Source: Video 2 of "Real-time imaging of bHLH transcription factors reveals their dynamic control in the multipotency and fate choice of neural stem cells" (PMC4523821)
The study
The authors fuse fluorescent proteins to the bHLH transcription factors Hes1, Ascl1 and Olig2 and film living mouse neural stem cells, to follow each protein over time in single cells at close to its natural expression level.

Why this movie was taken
It is the Ascl1 example in self-renewing conditions; companion movies show Hes1 and Olig2. The cells are a neural stem cell culture from transgenic mice carrying a BAC (a long piece of genomic DNA) that expresses Venus fused to Ascl1 under Ascl1's own regulatory sequences. Green is Venus-Ascl1 signal, so brightness reports the amount of fusion protein. The fusion is short-lived (bHLH protein half-lives are about 20 min) and dim. Single panel, confocal fluorescence microscopy. The printed clock (h:min:s) runs from 00:00:00 to 20:30:00; with 493 frames this works out at about 2.5 min per frame. No scale bar is given.

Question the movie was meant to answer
How does the Venus-Ascl1 level in individual self-renewing neural stem cells behave over time?

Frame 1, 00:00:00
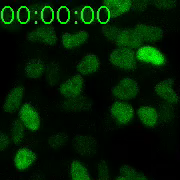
These neural stem cells carry Ascl1, a bHLH transcription factor that pairs with E proteins and binds E-box DNA, switching on Notch ligands such as Dll1, cell-cycle genes and, in other settings, the neuronal differentiation program. Other work shows that Notch signalling from neighbours induces Hes1, which represses both its own gene and Ascl1. Because Ascl1 protein lasts only about 20 minutes, its level at any moment reflects the last hour or so of synthesis, so Venus-Ascl1 should follow changes in expression closely, with a modest lag while Venus matures. The movie asks whether each self-renewing cell holds a steady level or changes it over time.

At the start, the fusion protein sits in the nuclei, as expected of a DNA-binding factor: smooth ovals carry the signal while the surrounding cytoplasm is nearly dark. The cells share a culture yet differ widely in Ascl1. One nucleus is far brighter than its immediate neighbour, several are intermediate, and many are barely above background, though some of the faintest may lie partly out of the focal plane. This spread could mean stable differences between cells, or cells caught at different phases of a changing level; a single time point cannot separate these.

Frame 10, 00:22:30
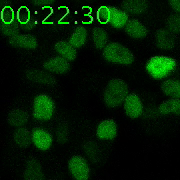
The neural stem cells hold their different Ascl1 levels through this interval while moving briskly among one another. The brightest nucleus stays by far the brightest, and the large dim nucleus nearby stays dim. The interval is about one protein half-life, so if synthesis had stopped in the bright cell its Venus-Ascl1 should have fallen by roughly half, or somewhat less if Venus was still maturing. It does not, so that cell is probably still making Ascl1 about as fast as it degrades it. This rules out rapid flicker, but not slower swings over hours.

The cells also exchange neighbours: the dim cell beside the brightest one slides beneath it to its far side without lighting up. Any change in Notch contacts would probably need longer to reach Ascl1 protein. The brightest nucleus goes from elongated to rounder, probably deforming as its cell migrates; rounding before mitosis is possible, but no division is visible.

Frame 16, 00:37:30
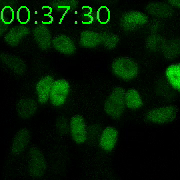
The neural stem cells keep their separate Ascl1 levels while continuing to rearrange, so expression still changes much more slowly than cell position. The brightest cell stays far brighter than the others as its nucleus partly leaves the field. Its Venus-Ascl1 falls by only about 5% over 37 minutes, nearly two half-lives, when protein made before the movie should have fallen to roughly a quarter without replacement. This cell is therefore still making Ascl1, and almost none of its signal sits at the display ceiling, so a larger change is not being hidden there.

Its nucleus becomes notched and then elongated, with the Venus-Ascl1 still sharply confined and a small dark spot inside, probably a nucleolus. This weakens the earlier suggestion of mitotic rounding and favours deformation during migration.

Two intermediate cells on the opposite side meet and end up side by side with similar Ascl1. They look like daughters but were already separate cells, and contact has not yet driven their levels apart. Below them, another nucleus advances and narrows, consistent with migration.

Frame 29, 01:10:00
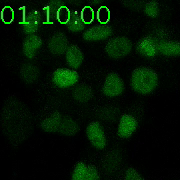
Most neural stem cells that can still be followed keep roughly their own Ascl1 level through another 32 minutes, about one and a half half-lives, so synthesis and degradation are probably close to balanced in them. The brighter member of the touching pair stays bright after its partner moves away, and a compact, fairly bright cell also holds its level as it migrates clear of its large dim neighbour. That neighbour's nucleus compacts and looks slightly brighter, but its shape or focal depth could account for this. The brightest cell has left the field, so its later level is unknown.

Two cells give the first signs of division. One weakly expressing cell loses its distinct nucleus after about 01:00, and a broad, faint haze of Venus-Ascl1 fills its place, probably because the nuclear envelope breaks down at mitotic entry and releases the protein into the whole cell. On the opposite side, another broad, hazy patch persists from about 00:55, and at 01:10 a small, bright nucleus condenses within it, as expected if a telophase nucleus is starting to recapture Ascl1. A third nucleus becomes large and round but still confines its Ascl1, with a dark, probably nucleolar centre; it may be in G2 or simply spreading.

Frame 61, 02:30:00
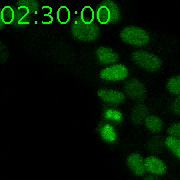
The neural stem cells are dividing, and Ascl1 passes through mitosis into both daughters. The brighter member of the former touching pair keeps or slightly raises its Ascl1 for most of an hour as its nucleus stretches and broadens. By 02:10 its Venus-Ascl1 fills a large, evenly lit and dimmer body that rounds into a sphere, as expected when the nuclear envelope breaks down and the protein spreads through the rounded cell. By 02:30 two small, similarly bright nuclei lie where it was, with only faint signal around them. Ascl1 has probably been re-imported, or partly held on chromatin. So the roughly 20-minute dimming and rebound probably reflect dilution and reconcentration more than changed synthesis.

The earlier hazy, weakly expressing cell is followed by two weak nuclei by 01:37:30, supporting mitotic entry, and the other hazy patch resolves into a bright pair between 01:12:30 and 01:20. Daughters thus start with matched levels, so division itself does not force siblings apart; later Notch signalling still could.

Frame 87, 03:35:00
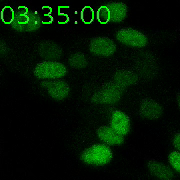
The newborn sister cells are back in interphase, but a third cell now hides which nucleus is which. They begin as small, similarly bright, touching nuclei. From about 03:07:30 they are larger and less intensely bright, as expected when chromatin decondenses and the nucleus swells, diluting the protein. At the same time a larger, intermediate nucleus slides against them and all three overlap, so that from 03:25 only two outlines can be resolved. One is brighter and has a dark, probably nucleolar spot. The difference could be between a sister and the neighbour, or could come from overlap, so it does not show the sisters' Ascl1 diverging.

Another cell gives the first clear decline without a new division. One of the bright pair born about 01:10 becomes steadily weaker beside a brighter neighbour, and the two part while the neighbour roughly holds its level. From 02:40 to 03:30 it loses about 40% of its Venus-Ascl1. Complete shutdown over those 50 minutes would leave under a fifth, so synthesis is probably reduced, not stopped. Its nucleus shrinks in outline and does not swell, so dilution cannot explain the fall, although partial loss of focus could contribute.

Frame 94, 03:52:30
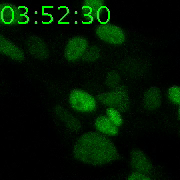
A strongly expressing neural stem cell beside the crowded sisters and their neighbour enters mitosis, and its Ascl1 escapes the nucleus almost at once. At 03:45 Venus-Ascl1 is still confined to a bright nucleus that has become deeply notched, perhaps a late-prophase indentation of the envelope by spindle microtubules. By 03:47:30 it fills a large, even, much dimmer cell body, so the envelope has broken down within about one frame. Degradation alone would remove only about 8% in 2.5 minutes, so this dimming is mainly dilution into the cytoplasm. No daughters are visible yet.

The crowded group beside it begins to sort itself out. The two outlined nuclei move apart, and a small nucleus emerges between them from about 03:47:30 and looks bright within five minutes. That is too quick for new synthesis and Venus maturation, so it was probably hidden beneath the brighter nucleus or out of the focal plane, and is likely to be the missing third member of the group. The dimmer outlined nucleus brightens by only about a tenth, within what reduced overlap or focus could do.

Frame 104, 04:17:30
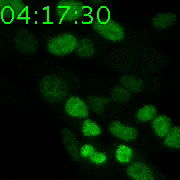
The mitotic neural stem cell completes its division, and both daughters concentrate the inherited Ascl1 in their nuclei. From about 03:57:30 a darker band crosses the rounded cell, about 30% dimmer than the cytoplasm on either side and probably the metaphase chromosomes excluding much of the Venus-Ascl1. This argues against strong retention on chromatin, and fits other work in which Ascl1 is excluded from mitotic chromatin in neural stem cells (PMC9157305). By 04:10 two dim cell bodies lie side by side; Venus-Ascl1 gathers at their centres by 04:12:30 and forms compact, bright nuclei by 04:17:30. A rise this fast is best explained by nuclear import, not new synthesis. One daughter's nucleus looks bilobed, perhaps still re-forming.

A second bright cell enters mitosis: its nucleus notches at 04:05, shrinks within a faint haze by 04:10, then gives way to a large dim sphere as its Ascl1 disperses. This is the large bright member of the group that overlapped the earlier sisters. Division under two hours after birth is implausible, so it is probably the neighbour that slid against them and not one of the sisters. Other trackable cells roughly keep their levels.

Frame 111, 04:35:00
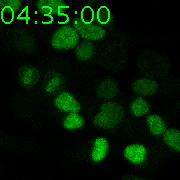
The second mitotic neural stem cell finishes dividing, and its daughters begin recapturing Ascl1 in their nuclei. Venus-Ascl1 stays spread through the large, dim mother until about 04:30. By 04:32:30 two faint cell bodies sit side by side, and by 04:35 each holds a narrow brighter bar, roughly parallel to its sister's. These are probably flattened telophase nuclei resuming import as their envelopes reseal, since synthesis could not concentrate the protein so sharply within one frame. This repeats the earlier division, with roughly 20 minutes between dispersal and re-import.

The earlier daughters stay similarly bright while their nuclei enlarge. The bilobed one joins into a bent, then rod-shaped nucleus, supporting a single nucleus still reshaping rather than two cells.

Nearby, an intermediate nucleus broadens and dims gradually, then overlaps a weak neighbour in one large patch. Mitotic entry is possible, but flattening or defocus would fit the slower fading. Most other trackable cells hold their levels.

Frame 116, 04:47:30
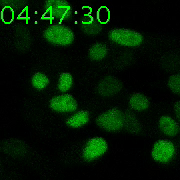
The newborn daughters finish recapturing Ascl1 and begin rebuilding interphase nuclei. By 04:37:30 the cytoplasmic haze has nearly gone and the narrow bars are brighter, so most import is completed within about one to two frames. Over the next ten minutes the two nuclei round up and widen, probably as chromatin decondenses and the envelope expands, and they remain similarly bright. The rod-shaped nucleus from the previous division also broadens into an oval, continuing the same remodelling somewhat later.

The large, dim patch resolves into two separate nuclei, one intermediate and one weak. Neither has dispersed its Ascl1, so the mitotic entry I considered possible is unlikely; overlap of two cells explains the patch. Their different levels survive close contact.

One intermediate nucleus near them dims modestly without dividing. Complete shutdown would leave about 65% after 12.5 minutes, so reduced synthesis is possible, but so is a focal shift. Most other trackable cells hold their levels while migrating.

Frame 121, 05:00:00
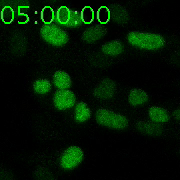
The newborn neural stem cells keep rebuilding their nuclei, and their Ascl1 stays nearly matched. One daughter's narrow nucleus widens into an oval while its sister remains small and compact, so the two are not expanding in step. Both look slightly less intense, as expected if nuclear swelling dilutes the Venus-Ascl1, though this is close to the noise. The widening daughter also comes into contact with a larger bright nucleus, which rounds up without losing its signal. Twelve minutes is too short for a new Notch contact to show in Ascl1 protein.

The overlapping intermediate and weak cells now separate fully, and the weak cell stays weak beside another brighter neighbour, which supports two cells with independent levels.

Meanwhile two neighbouring cells that have not divided have been brightening step by step since about 04:00. A large nucleus rises by more than half, and the small weak nucleus beside it nearly doubles to intermediate. Their outlines shrink too little to concentrate the protein this much, so both are probably making Ascl1 faster than they degrade it, although focus could contribute. This is the first sign of a slow rise. One bright cell leaves the field, so its later level is unknown.

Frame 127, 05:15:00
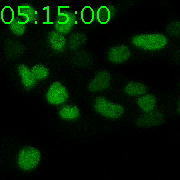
The newborn daughter cells trade places while keeping closely matched Ascl1. The one that had widened into an oval stretches and bends over its compact sister around 05:07:30 to 05:10, then emerges on her far side and narrows into a wedge. It also leaves the larger bright nucleus it had touched, so that contact was brief. The reshaping is probably migration squeezing a soft young nucleus. Sister levels therefore still show no clear divergence about 40 minutes after division.

A strongly expressing cell above them abruptly becomes smaller, dimmer and mottled between 05:12:30 and 05:15. Degradation alone is too slow for this. Nuclear shrinkage preceded Ascl1 dispersal in the second mitosis, so it may be entering mitosis, but a focal shift is equally possible and no rounded, evenly filled cell is visible yet.

The isolated bright cell migrates quickly as its nucleus rounds and dims slightly, which flattening or focus could explain. Most other trackable cells keep their own levels despite new contacts.

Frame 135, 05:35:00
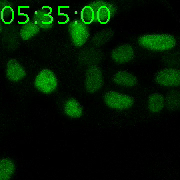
The newborn sisters keep matched Ascl1 as they separate, and by now that says something about their synthesis. They slide apart between 05:17:30 and 05:27:30 as both nuclei round into ovals, and they stay similarly bright until one leaves the field. After about 55 minutes, nearly three half-lives, only about 15% of the inherited protein should remain, so both are probably making Ascl1 at similar rates. The remaining sister is slightly dimmer, as nuclear swelling or reduced synthesis could explain.

The mottled cell I thought might be entering mitosis instead regains a large, bright, smooth nucleus within ten minutes and migrates away with its Ascl1 confined, so the earlier dimming was probably a focal shift.

An intermediate nucleus dims as its weak neighbour moves from below it to beside it. Twenty minutes of shutdown would halve its Ascl1, so reduced synthesis is possible, but its outline also shrinks, and lost overlap or focus could contribute. Most others, including the large bright cell, hold their levels.

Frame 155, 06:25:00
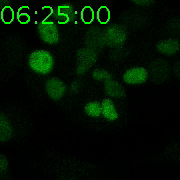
Two more neural stem cells enter mitosis, and one completes it, so dispersal and recapture of Ascl1 now looks like a regular part of division here. An intermediate-to-bright nucleus gives way to a large, dim sphere by 05:50, and two compact, matched bright nuclei lie there by 06:15, about 25 minutes later. The second is the large cell that had been brightening since about 04:00: its nucleus shrinks by 06:00, and one frame later its Venus-Ascl1 is spread through a large, dim cell. No two daughters can be resolved by 06:25.

The remaining daughter of the division seen at 04:35 now loses Ascl1 in earnest. At 05:35 it held about two-thirds of its post-division peak, and by 06:25 it is down to under half. Its nucleus has stopped enlarging, so dilution no longer explains the fall. Shutdown over these 50 minutes would leave about 18% of the 05:35 level, and about two-thirds remains, so synthesis is probably reduced but not off. The large bright cell it touches for some 25 minutes keeps its Ascl1 within about 10%, so the two are changing independently. The small cell that had brightened earlier also dims again, by about a quarter.

A compact bright nucleus almost vanishes between 06:17:30 and 06:25, when degradation alone would leave about 77%. It probably left the focal plane; mitotic entry remains possible.

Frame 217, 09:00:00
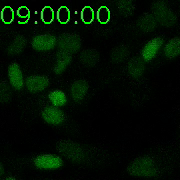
The large bright neural stem cell that had held its Ascl1 steady now divides, again passing the protein to both daughters. At 06:47:30 its compact nucleus gives way to a broad, dim, evenly filled sphere, as expected after envelope breakdown, and by 07:12:30 two small, bright nuclei lie there. The sisters separate and then lose Venus-Ascl1 in parallel, each down by about half at 09:00. Their nuclei swell by about a third, which explains part of the loss; the rest points to lower synthesis in both. They stay closely matched throughout, although one runs along the field edge.

The older daughter, from the division at 04:35, can be followed throughout and changes direction. It sinks to about a quarter of its post-division peak by 08:17:30, then rises by more than half in the next 40 minutes with no change in nuclear size. Renewed synthesis is the likely reason, since the newer sisters are fading over the same time, which argues against a field-wide change in focus or illumination. This is the first cell here to show Ascl1 falling and then recovering without dividing.

A weaker cell beside them also rounds up, and two weak nuclei replace it by about 07:00. A cluster of very bright, condensed fragments appears at 06:57:30 and fades within about ten minutes, probably the remains of a dying cell.

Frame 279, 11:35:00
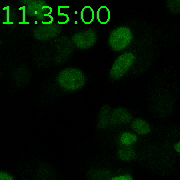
Several neural stem cells now change Ascl1 slowly and in different directions without dividing. The older daughter that had begun to recover keeps rising until about 09:50 to 10:00, to about twice its low point and half of its post-division peak, before it slips off the field edge still fairly bright. So within one cell Ascl1 has fallen about fourfold and then doubled over five hours, with a nucleus of nearly constant size for most of that time. The two newer sisters continue down together to just under half of their starting level by 09:47, and one goes on to about a third by 10:30.

That cell joins a compact cluster whose two brightest nuclei sit side by side with nearly matched Venus-Ascl1 from about 09:50. Both blur and dim sharply around 10:50, but each is bright again within about 10 to 20 minutes. Synthesis and Venus maturation are too slow for such a rebound, so they probably dipped out of the focal plane, and at least one is still bright at 11:35. The cluster as a whole is therefore not shutting Ascl1 off, despite its close contacts.

Above them, a large round nucleus with a dark, probably nucleolar centre raises its Ascl1 by about a third between 10:27 and 11:30 at constant size. So the falls are not culture-wide bleaching.

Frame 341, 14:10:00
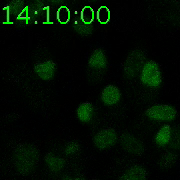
The large round neural stem cell that had been raising its Ascl1 divides. Its level keeps climbing, to about 70% above that at 10:30, as the nucleus rounds up. At 12:12:30 Venus-Ascl1 is suddenly spread through a broader, much dimmer ellipse, and by 12:40 two compact, bright daughters have recaptured it. So a rising or high level does not mean a cell has left the cycle. A third compact nucleus that joins them has migrated in from the earlier cluster and is not a sister. The two daughters stay matched, peak at about 13:15, and by 14:10 have slipped by about a quarter while their nuclei enlarge only a little.

Over the same time, two intermediate cells, apparently from the cluster, move the other way. One can be followed throughout and doubles its Venus-Ascl1 between 13:00 and 14:10 without dividing and with little change in nuclear size. The other rises by about half, though it is briefly cut by the field edge. Opposite trends in neighbouring cells make a shift of focus or illumination an unlikely cause, so synthesis has probably increased in these two as it falls in the daughters.

Below them, one nucleus becomes clumped and flecked from 12:52:30, splits into two bright pieces at 13:32:30 and fades after 13:40, while a smooth nucleus nearby is a separate cell. This cell is probably dying.

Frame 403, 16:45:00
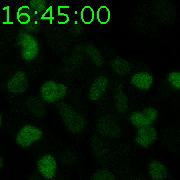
Single neural stem cells now complete slow rises and falls of Ascl1 without dividing. The cell that doubled its Venus-Ascl1 before 14:10 peaks at about 14:55, stays high until about 15:40, then falls to about half of its peak by 16:45. It has gone from low to high and back in about four hours. Its nucleus is steady in size through most of this, so swelling cannot explain the change.

The two daughters born around 12:40 fall together at first, each to about half or less of its peak by 15:15, which again favours reduced synthesis in both. They then part: one stays weak, while the other climbs back by about half at 16:20 and begins to slip again. Sisters can therefore keep step for two to three hours and still diverge later. The brighter nucleus near the weak sister at 16:20 is the falling cell passing over it, not a recovery.

Other cells climb. A larger nucleus from the earlier cluster brightens until about 15:45, one near the field edge rises by nearly half over 100 minutes, and another nearly doubles after 15:50. A bright cell at the opposite edge probably divides: its nucleus gives way to a large, dim body by 15:52:30, and two similar nuclei lie there at 16:20, compact and bright by 16:45.

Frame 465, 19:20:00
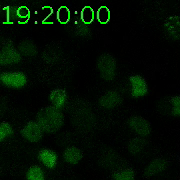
Ascl1 rises in some neural stem cells before they divide and falls in daughters after they divide, and one cell that has not divided rises for a second time. Among the compact cells opposite the earlier cluster, the nucleus that had been brightening disperses its Venus-Ascl1 into a large, dim sphere at 17:10, and two small, elongated nuclei recapture it by 17:40. These sisters stay level until about 18:10, then both fall to less than half by 19:10. Swelling of their nuclei is too small to explain this. Shutdown for that hour would leave about an eighth, so synthesis is probably reduced but not off.

Beside them, the cell that had peaked at about 14:55 lies low until about 17:40 and then rises again by about half, to a second high near 18:55, about four hours after the first. Its nucleus does not shrink as it brightens, and the sisters fade meanwhile, so focus or illumination is an unlikely cause.

The bright central cell, probably the one that had been climbing since the afternoon of neighbour exchanges near 16:30, nearly doubles its Ascl1 by 18:40. At 19:02:30, one frame after its nucleus shrinks, a broad, dim body takes its place, which is best explained by mitotic entry. The mottled nucleus alongside is a separate cell. It and the flecked cells at the field edges may be dying.

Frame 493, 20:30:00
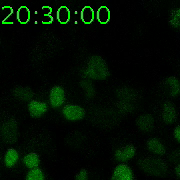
The broad, dim neural stem cell beside the mottled nucleus was mitotic, and both daughters recapture its Ascl1. Two faint cell bodies lie there by 19:32:30 and two compact, bright nuclei by 19:37:30, about 35 minutes after dispersal. They remain matched and nearly as bright until 20:30, when under a fifth of the protein present at 19:42:30 should remain, so both are probably making new Ascl1. The mottled nucleus becomes ring-like, then fades after 19:55, so death or focus loss remains possible. Near the field edge, another large, dim sphere gives way to two compact nuclei by about 19:57:30, a further division. A bright cell beside it also disperses its Ascl1 at 19:27:30 but stays round and dim for over half an hour and fades after 20:02:30 with no daughters seen; it may be delayed in mitosis or drifting out of focus.

Elsewhere, a bright cell weakens after 20:07:30 without visible mitosis. Reduced synthesis could explain this, but it shrinks and overlaps a weaker neighbour.

Overall, individual Ascl1 levels pass through division and then swing up and down two- to fourfold over hours, each cell on its own schedule. Highs in single cells lie about three to five hours apart. Other work reports Ascl1 oscillations of 2–3 hours in neural progenitors (PMC4251449); these swings resemble them but are slower and too few to measure a period.

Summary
Ascl1 is a short-lived, E-box-binding factor, known from other work to activate Dll1 and cell-cycle genes and to be repressed by Notch-induced Hes1. With a half-life of about 20 minutes, a sustained Venus-Ascl1 signal means continuing synthesis. From 00:00:00, motile neural stem cells share the culture yet differ widely in nuclear Ascl1, and over tens of minutes each mostly keeps its own level while exchanging neighbours.

Cells also keep dividing. Ascl1 disperses through the rounded mother within about one frame, then concentrates some 20 to 35 minutes later in two similarly bright daughter nuclei (clearest at 03:47:30–04:17:30, 04:12:30–04:37:30, 05:50–06:15, 06:47:30–07:12:30, 12:12:30–12:40, 17:10–17:40 and 19:02:30–19:37:30). These abrupt changes mainly reflect relocation rather than synthesis.

Over hours, levels swing. Several cells brighten before dividing (10:30–12:07, 15:50–17:05 and 16:45–18:40). Many daughters then fade to about half or less over one to three hours, usually in parallel with their sister (07:20–09:45, 13:20–15:15 and 18:10–19:10). Some later recover without dividing.

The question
Venus-Ascl1 in individual self-renewing cells is not steady. It rises and falls two- to fourfold over hours, asynchronously between cells. The best single cell doubles from 13:00 to a peak near 14:55, halves by 16:45, and rises again by about half to a second high near 18:55, without visible division. A daughter born at 04:35 falls about fourfold by 08:17:30 and doubles by 09:50. A daughter born at 12:40 peaks near 13:20, halves, and rises again by about half at 16:20. Highs thus lie about three to five hours apart.

Nuclear size changes too little to explain most of these swings. Neighbours move in opposite directions at the same time, and overall brightness recovers late in the movie, so bleaching or field-wide focus drift is unlikely, although single-plane imaging leaves short focal dips (as at 10:50). Other work reports 2–3 hour Ascl1 oscillations, out of phase with Hes1 (PMC4251449). The swings here are compatible and somewhat slower, but too few cycles stay in view to establish a period or regularity.

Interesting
First, metaphase chromosomes appear to exclude much of the Venus-Ascl1 (a band about 30% dimmer, 03:57:30–04:05), and daughters regain it within minutes. Other work finds Ascl1 excluded from mitotic chromatin in neural stem cells, with its target Dll1 reactivated late (PMC9157305). I am confident of dispersal and re-import, and fairly confident of exclusion. A histone-labelled line imaged in three dimensions would test it in these cells.

Second, Ascl1 often climbs before division and falls afterwards in both sisters. The fall may mark a shared Notch or Hes1 phase, or a cell-cycle-linked change in Ascl1 synthesis or stability. Confidence is moderate: some cells divide without a clear climb, nuclear swelling contributes early, and one cell rises and falls with no division. A cell-cycle reporter, with and without Notch inhibition, would separate these.

Third, sisters can keep step for two to three hours and then part: of the pair born at 12:40, one rebounds by 16:20 and the other stays weak. They may inherit a regulatory phase that drifts, or later Notch signalling may separate them. This rests on one pair. Lineage tracking with a Hes1 reporter and a membrane label would test whether contact drives the split.

